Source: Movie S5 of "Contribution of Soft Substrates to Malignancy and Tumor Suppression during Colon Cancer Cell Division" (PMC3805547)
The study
The authors culture human SW480 colorectal adenocarcinoma cells on glass or on polyelectrolyte multilayer films of different stiffness and follow cell division by live imaging and fixed-cell staining.

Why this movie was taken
It accompanies the figure panel on time-lapse monitoring of chromosome segregation. The cells were synchronized by mechanical mitotic shake-off and replated on the film called E50, a (PLL/HA)24 stratum capped with two PSS/PAH layer pairs, apparent elastic modulus about 50 kPa. DNA was labelled with Hoechst before shake-off. Two views of the same field are side by side; they are not labelled, but from the methods the left is phase contrast and the right is Hoechst (DNA) fluorescence, shown in grey. Images were taken every 5 min for up to 2 h 30 with a 40x objective; the printed clock runs from 00:00 h to 02:15 h in the usable frames. No scale bar is visible in the frames.

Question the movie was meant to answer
How do the cell and its DNA behave over time on this substrate?

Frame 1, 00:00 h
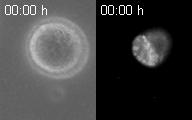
This is a single human SW480 colorectal cancer cell, an aneuploid, chromosomally unstable line. Normally such a cell rounds up for mitosis as cortical actomyosin tenses and its adhesions loosen. It condenses its chromosomes, breaks down the nuclear envelope, aligns sister chromatids on a bipolar spindle and, once the assembly checkpoint is satisfied, separates them before cytokinesis. Residual adhesions and the tension they carry help orient the spindle and let the daughters respread. The experiment asks whether a cell on a film of about 50 kPa, far softer than glass, still completes these steps faithfully.

The cell is now round, with a phase-bright rim and no visible lamella or furrow, as expected soon after shake-off, though poor adhesion alone would also keep it round. Its Hoechst-labelled DNA is not a compact metaphase plate. A sharp, grainy mass, edged by a dense band, adjoins a dimmer, blurred one, which probably lies at another depth. The grain and the smooth outline suggest chromatin condensing inside a nucleus, perhaps in prophase. The two parts could be two overlapping nuclei, which would make the cell binucleate, or lobes of one folded nucleus. Misarranged mitotic chromosomes are also possible; later frames should help decide.

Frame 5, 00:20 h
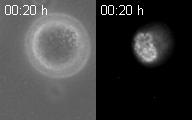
The cell stays in a rounded, pre-segregation state: over 20 minutes it forms no metaphase plate, separates no chromatid sets and cuts no furrow. The sharper Hoechst-labelled mass now looks more coarsely beaded, with a lobed, notched outline. This could mean that chromatin is condensing further in a prophase-like nucleus, but the focal plane shifted, so a different optical level of the same chromatin could look similar. The mass still keeps a mostly continuous edge, which favours an enclosed nucleus over scattered prometaphase chromosomes, though Hoechst cannot show whether the envelope is intact.

The dense band is no longer distinct and the neighbouring DNA has faded into haze. The band was therefore probably an overlap or fold between two parts at different depths, and the fading is not evidence of DNA loss. One lobed nucleus and two nuclei both remain possible. With no lamella extending, the cell has not begun to spread on the film, consistent with mitotic rounding or weak adhesion.

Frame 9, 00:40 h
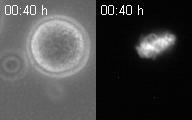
The cell has entered mitosis proper and is gathering its chromosomes toward a metaphase plate. By 00:25 the smooth, beaded nuclear outline gave way to a compact, brighter mass, so the envelope probably broke down around then, though Hoechst cannot show it directly. This supports the prophase reading. At 00:30 the chromosomes formed two clumps joined by a narrow bridge, and by 00:35 they lay in one bar across much of the rounded cell. Such rapid gathering probably reflects spindle microtubules capturing kinetochores and motors moving chromosomes toward the equator.

The bar is still ragged at 00:40, broader than at 00:35 and with DNA protruding along its sides. Some chromosomes may be unaligned, or the plate may have tilted; separating chromatids would form two parallel sets, which are not evident. The formerly dim DNA appears to have joined this array, so either one lobed nucleus or two nuclei entering mitosis together could have supplied it. The cell remains round and unfurrowed, so full spreading is not needed for this congression.

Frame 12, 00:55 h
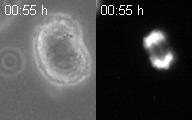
The cell has entered anaphase and begun cytokinesis. At 00:45 it still held a ragged plate with DNA projecting from both faces, either long chromosome arms or unaligned chromosomes. By 00:50 the DNA was a ring with a dim centre, probably early anaphase with two curved sets still joined at their ends, though a tilted plate seen face-on could look similar. By 00:55 two compact masses lie apart, roughly perpendicular to the former plate, so one bipolar axis has divided the DNA. Separase presumably cut cohesin once the checkpoint was satisfied or bypassed, and the spindle then pulled the chromatids poleward.

Faint Hoechst signal still spans the gap, mostly along its sides. It could be lagging chromatids or chromatin bridges, or out-of-focus DNA, so segregation errors remain unproven.

The cell has elongated along this axis and indents on one side between the masses. This is probably an asymmetric furrow, driven by a RhoA-activated actomyosin ring in other animal cells.

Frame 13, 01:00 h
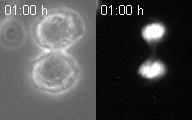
The cell has moved through late anaphase into telophase while its furrow closed, leaving two round daughters joined at a narrow neck. The furrow now indents both sides, confirming the earlier one-sided notch as its start, and most of the ingression took under five minutes. The DNA masses lie about 1.7 times farther apart, one in each daughter. Spindle elongation (anaphase B), helped by the daughters rounding apart, probably drove this. Each curved set has drawn together into an oval, one with a notch facing its sister. Their outlines are no smaller and the Hoechst signal is partly saturated, so further condensation cannot be judged.

The haze between them has narrowed to a faint Hoechst-labelled strand, about a tenth as bright as the masses, that runs through the neck and flares where it meets each mass. This makes a chromatin bridge more likely than out-of-focus light, though blur cannot be excluded. A dicentric chromosome or incompletely untangled sister chromatids could produce it, and the movie cannot say whether the film contributed. In other mammalian cells, trapped chromatin can delay abscission through Aurora B (PMC8699595), so the strand's fate matters.

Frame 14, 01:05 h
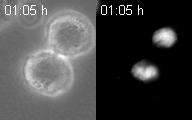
The daughters have moved from separating to settling in telophase. Their DNA masses stay about the same distance apart, so spindle elongation has largely finished. The pair has instead swung by roughly 30 degrees as a unit, with both round cells still pressed together at a bright junction. That suggests they remain loosely anchored to the film, with no respreading yet. Whether the midbody has been cut cannot be seen.

The strand through the neck is no longer visible. It may have resolved, snapped or retracted, but the whole Hoechst image is dimmer, so a faint bridge could simply have dropped below detection.

Without the earlier saturation, both masses show uneven chromatin and a cleft toward the sister cell, and one carries a dimmer cap there. Ring-shaped or lobed telophase nuclei would look like this, as would late-arriving chromatin being drawn in. Decondensation may be starting, but the dimming is not evidence for it.

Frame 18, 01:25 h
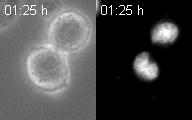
The daughters are rebuilding interphase-like nuclei while remaining round and attached. Their DNA masses stay equally far apart, but each Hoechst outline has grown in area by roughly 40% since 01:05, in both cells alike. The outlines are no blurrier, so most of this is probably real growth. It suggests that chromatin is decondensing and, as in other animal cells, nuclei are swelling by import through new envelopes, though brightness varies and the chromatin grain has not clearly changed.

One nucleus takes a kidney shape: by 01:10 its shallow cleft is a deep notch facing the junction, and it persists. The dim cap was therefore probably part of a lobe beside this notch, rather than separate chromatin arriving late. The envelope may have sealed around unevenly grouped chromosomes or spindle remnants; trailing bridge chromatin could also have drawn out the lobe.

No strand crosses the neck, even at 01:10 when the nuclei were bright. However, the Hoechst background has been cut to black throughout this interval, which could hide a bridge as faint as the one at 01:00, so its resolution, breakage or retraction is likely but not shown. No separate micronucleus is evident.

Neither daughter extends a lamella, so nuclear recovery precedes respreading; abscission remains unresolved.

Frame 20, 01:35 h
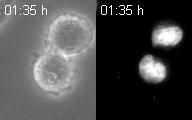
The daughters continue their slow return to interphase, and the cortex of one may be becoming active again. Both Hoechst outlines are larger than at 01:25, in line with continued nuclear swelling, although the signal at 01:35 is partly saturated and exaggerates it. The kidney-shaped nucleus keeps its notch facing the junction, but by 01:35 the lobes have drawn closer and the cleft is narrower. Swelling could round out the lobes; a turn of the nucleus or the saturation could also fill the gap. The sister nucleus has become longer and more oval since 01:30, before that brightening, so reshaping or rotation contributes.

In the notched daughter, a cluster of phase-bright granules comes into view at 01:30 and persists, lying on the side away from its sister where similar granules were visible at 01:05–01:10. They are therefore probably vesicles or vacuoles returning to focus as the cell rolls or settles, rather than newly formed ones. Its outer margin becomes uneven at 01:35, and fine projections fringe the cells near the junction. Small ruffles, blebs or retraction fibres would look like this, but a focus change could reveal them too.

Neither daughter has spread a lamella, and the pair remains joined.

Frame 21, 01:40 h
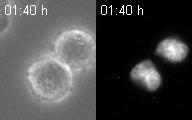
The joined daughters are reorienting, and their nuclei are turning or reshaping inside them. The pair swings by roughly 20 degrees while the DNA masses keep their spacing, so the cells probably still pivot as a unit on weak anchorage. A neighbouring cell shifts by almost the same distance in the same direction, so nearly all of the pair's travel is shared, through field drift or loose cells moving together; only the pivot belongs to the pair itself.

Both Hoechst outlines stay about a quarter larger than at 01:25 although saturation has lifted, which supports real nuclear swelling. The kidney-shaped nucleus loses its notch toward the sister and shows a broad concavity on the opposite side. The nucleus or whole cell may have rolled, or the envelope may have refolded; the less saturated image also reveals internal relief better.

Both nuclei now taper toward the same side of the junction, the notched one through a dim apex. A residual chromatin tether or midbody microtubules could draw them out, but no strand is visible between them, and tilt could produce the same shape.

The notched daughter looks broader and more angular, perhaps through early cortical relaxation or flattening, though focus contributes. Neither cell extends a clear lamella.

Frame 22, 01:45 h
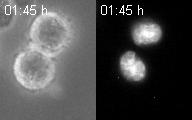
The daughters swing back as a weakly anchored pair, and neither has committed to spreading. The pair undoes its previous turn, rotating by 20 to 25 degrees in the opposite direction to about its 01:35 orientation, with the spacing of the DNA masses almost unchanged. This back-and-forth fits a loosely held pair rocking rather than steady rotation. It also moves more than half a cell diameter toward a neighbouring cell that shifts little, so field drift alone cannot explain the displacement.

The kidney-shaped nucleus again has a sharp notch facing its sister, and the opposite concavity is gone. The notch is therefore probably a lasting fold between lobes, hidden at 01:40 by rolling or focus rather than smoothed out by swelling. The sister nucleus has lost its taper and the other's apex is now a rounded lobe, which weakens the case for a chromatin tether; no strand is visible.

The notched daughter is round again, so its angular shape at 01:40 was not sustained flattening. The faint hazy patch beside it lies where a faint ring was already visible before division, so it is a stationary object uncovered as the cell moves away, not a protrusion. The sister's outer margin bears fine projections, possibly filopodia or retraction fibres.

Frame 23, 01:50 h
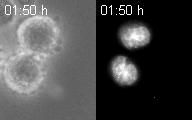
The daughters drift together toward their neighbours, and their margins become rougher, perhaps as cortical activity resumes. The pair moves by roughly a quarter of a cell diameter while the adjacent cell stays nearly in place, so stage drift is not the main cause. Contact or pulling by neighbours, fluid motion or weak crawling could move them; granular material now borders the notched daughter's outer side, probably part of another cell.

Small rounded bumps appear on the sister's free margin, including near the junction, with bright granules beside it in the notched daughter. These could be first blebs, ruffles or vesicles, although softer focus also blurs both rims. Neither cell has flattened.

The nuclear notch persists but is narrower. Both Hoechst outlines keep the area they had at 01:40–01:45 and the sister's is no rounder, so nuclear swelling has probably levelled off; the sister's dim outer shoulder may be tilt or focus. No Hoechst strand connects the two nuclei.

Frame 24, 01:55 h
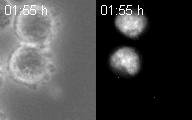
Blebbing now reaches the notched daughter too. Several small rounded bumps stand out from its free margin, on the side away from the neighbouring cells and around its outer end, where at 01:50 the rim was nearly smooth and only the sister bore clear bumps. Blebs form when cell pressure lifts membrane off the actin cortex, and in other cells they occur during mitosis and locomotion (PMC4632591) and in weakly adherent tumour cells (PMC4749172). Cortical reactivation after division, poor adhesion or early stress could each cause them here. The sister's free side has a broader, fuzzier border, perhaps a thin ruffle, but its focus is soft. Neither cell has flattened.

The pair moves again by roughly a quarter of a cell diameter and pivots slightly, while the DNA spacing holds.

The nuclear notch toward the sister vanishes and a deep concavity opens on the opposite side, as at 01:40. This recurrence suggests a nucleus with more than one fold, or one that rolls, rather than progressive rounding. Dim Hoechst signal in the hollow is probably out-of-focus chromatin.

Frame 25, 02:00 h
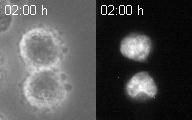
Blebs now stand out clearly on both daughters, so the cortex of the whole pair is probably active. Rounded bumps persist on the notched daughter's free side and are again distinct on the sister's, where they were first seen at 01:50, while irregular projections fringe both outer margins. The cells stay round and joined, so this is not yet spreading; cortical reactivation, poor adhesion or stress all remain possible.

The pair reverses its drift, moving more than half a cell diameter back from its neighbours and pivoting by roughly 15 degrees, while a neighbour stays nearly in place. Such a rapid reversal fits loose anchorage with fluid motion or a released pull better than directed crawling.

The kidney-shaped nucleus keeps its outward concavity, now nearly symmetrical between two lobes, which supports a real fold. Its dim apex again faces a taper on the sister nucleus, which keeps a tether possible, although rotation or nuclear folding could explain both tips. In this frame the Hoechst background is lifted above black, as it was when the strand was seen at 01:00, yet only a broad haze lies between the nuclei and no narrow strand. A bridge as bright as that one has therefore probably gone.

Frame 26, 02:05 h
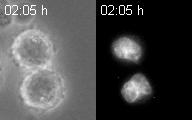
The daughters' blebbing has subsided on their free side, so the burst of cortical activity is not yet leading to spreading. Most of the bumps there at 02:00 are gone within five minutes, as expected if cortex reassembles under blebs and retracts them, although a focus shift could hide some. The notched daughter shows a thin second contour along its outer margin, perhaps a shallow ruffle or broad bleb, or the edge of a tilted sphere. The joined pair moves back toward its neighbours and pivots only slightly, keeping its DNA spacing.

The notched nucleus turns or refolds again: one lobe now fills much of the outward hollow, and bright Hoechst seams mark probable folds where lobes overlap. A round, dimmer area inside that lobe could be a reforming nucleolus or a dip in the fold. The nuclei still point toward each other through a dim apex and a taper. Their persistence through this movement makes real shape features more likely, but no DNA strand links them.

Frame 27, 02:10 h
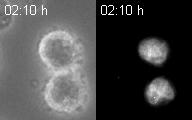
The daughters have resumed cortical activity on their free side, perhaps as an early attempt to spread. A granular, uneven fringe now borders both cells there and continues past the junction, broader than the bumps at 02:00. Clustered blebs or ruffles are likely; a first thin lamella is possible, but the cell bodies remain round and tilt or focus could widen the border.

The joined pair moves more than half a cell diameter toward this fringe and away from its neighbours, barely pivoting and keeping its DNA spacing. Protrusions may be pulling it, since the 02:00 excursion in this direction also came with blebbing on this side, but fluid motion of a loosely held pair fits equally well.

The kidney-shaped nucleus keeps its outward hollow and the round, dimmer area in one lobe, so both are probably real features. The tiny bright dots over that lobe are a fixed detector spot, visible in the same place against empty background earlier, and not chromatin fragments. The nucleus's apex is broader and the sister nucleus rounder, consistent with recovery or rotation; no Hoechst strand joins them.

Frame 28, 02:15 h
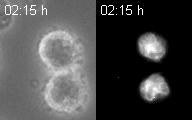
The daughters' nuclei have settled into an interphase-like state, one still misshapen. Their Hoechst outlines have kept about the same area since 01:40, so post-mitotic swelling has probably run its course for now. The notched nucleus keeps its outward hollow, now more sharply outlined, with bright Hoechst seams and the round, dim area in one lobe. That area probably reflects a nucleolus or fold. The sister again tapers toward the junction, so its rounder look at 02:10 was probably rotation or focus rather than recovery. Brighter signal exaggerates the relief.

The two nuclei shift together by a small fraction of a cell diameter, pivoting only slightly and keeping their spacing, so the pair probably still moves as a unit. The phase view simply repeats 02:10, so it cannot show whether the cortical fringe advanced or the cells began spreading.

The movie thus ends with two separated DNA masses, without a visible bridge or micronucleus. The earlier strand leaves segregation fidelity unproven.

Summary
This rounded SW480 cell completed one bipolar division on the 50 kPa film. A dividing cell condenses its chromosomes, aligns them on a spindle, separates sister chromatids and then constricts an actomyosin ring between them. From 00:00 to 00:20 h the Hoechst-labelled DNA stayed in a lobed, grainy, probably prophase mass (the 00:05 frame merely repeats 00:00). It compacted at 00:25 and formed a ragged plate by 00:35–00:45. A ring-like array at 00:50 probably marked early anaphase. By 00:55 two masses had separated and a furrow had begun, and by 01:00 the furrow left two round daughters joined at a neck. A faint strand between the masses was gone from view by 01:05 and did not reappear. From 01:05 to 01:40 both Hoechst outlines grew to nearly twice their area and then held steady, as expected of decondensing chromatin in swelling nuclei; one nucleus stayed notched. The joined daughters rocked back and forth and drifted, probably through weak anchorage. Blebs showed on one daughter by 01:50 and on both by 01:55–02:00, with a granular fringe at 02:10, but the cells never clearly spread. Abscission could not be judged.

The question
The movie answers partly. It clearly shows the cell entering mitosis, gathering its chromosomes (00:25–00:45), dividing its DNA into two masses (00:50–01:00) and furrowing (00:55–01:00), all while rounded. The daughters then rebuild nuclei but stay round and paired to the last usable phase view at 02:10; the phase image at 02:15 repeats it. Segregation fidelity is unresolved. The ragged plate and the strand at 01:00 suggest lagging chromatin or a bridge, yet no bridge or micronucleus is visible later, and Hoechst cannot count chromosomes. One unstable cell cannot show what the substrate contributes. In the companion movie on the E20 film, sister DNA sets also show a thin link in anaphase that is gone five minutes later, and those daughters also stay round, paired and rough-edged to 02:30. These features are therefore not particular to E50.

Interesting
1. A transient strand spans the neck at 01:00. It could be a chromatin bridge that resolved or broke; confidence is moderate to low because blur remains possible and most later frames have their background cut to black. At 02:00, when the background is visible again, no narrow strand is seen. Faster confocal imaging of H2B-GFP, then fixation for PICH, γH2AX and centromeres, would test this.

2. One daughter's nucleus keeps a deep notch that changes facing (01:10–02:15), while its sister is smoother. The envelope may have sealed around unevenly grouped chromosomes, or bridge tension may have drawn out a lobe. I am fairly confident of the fold, but not of its cause. Three-dimensional lamin imaging with chromosome tracking would help.

3. The daughters bleb (from 01:50, clearest at 01:55–02:00) and move back and forth as a pair without spreading. This could reflect cortical reactivation on weak adhesions, or stress from shake-off or Hoechst illumination. The behaviour is fairly clear, the cause uncertain. Paxillin and actin reporters, adhesive coatings across stiffnesses, blebbistatin and low-light controls would separate these.

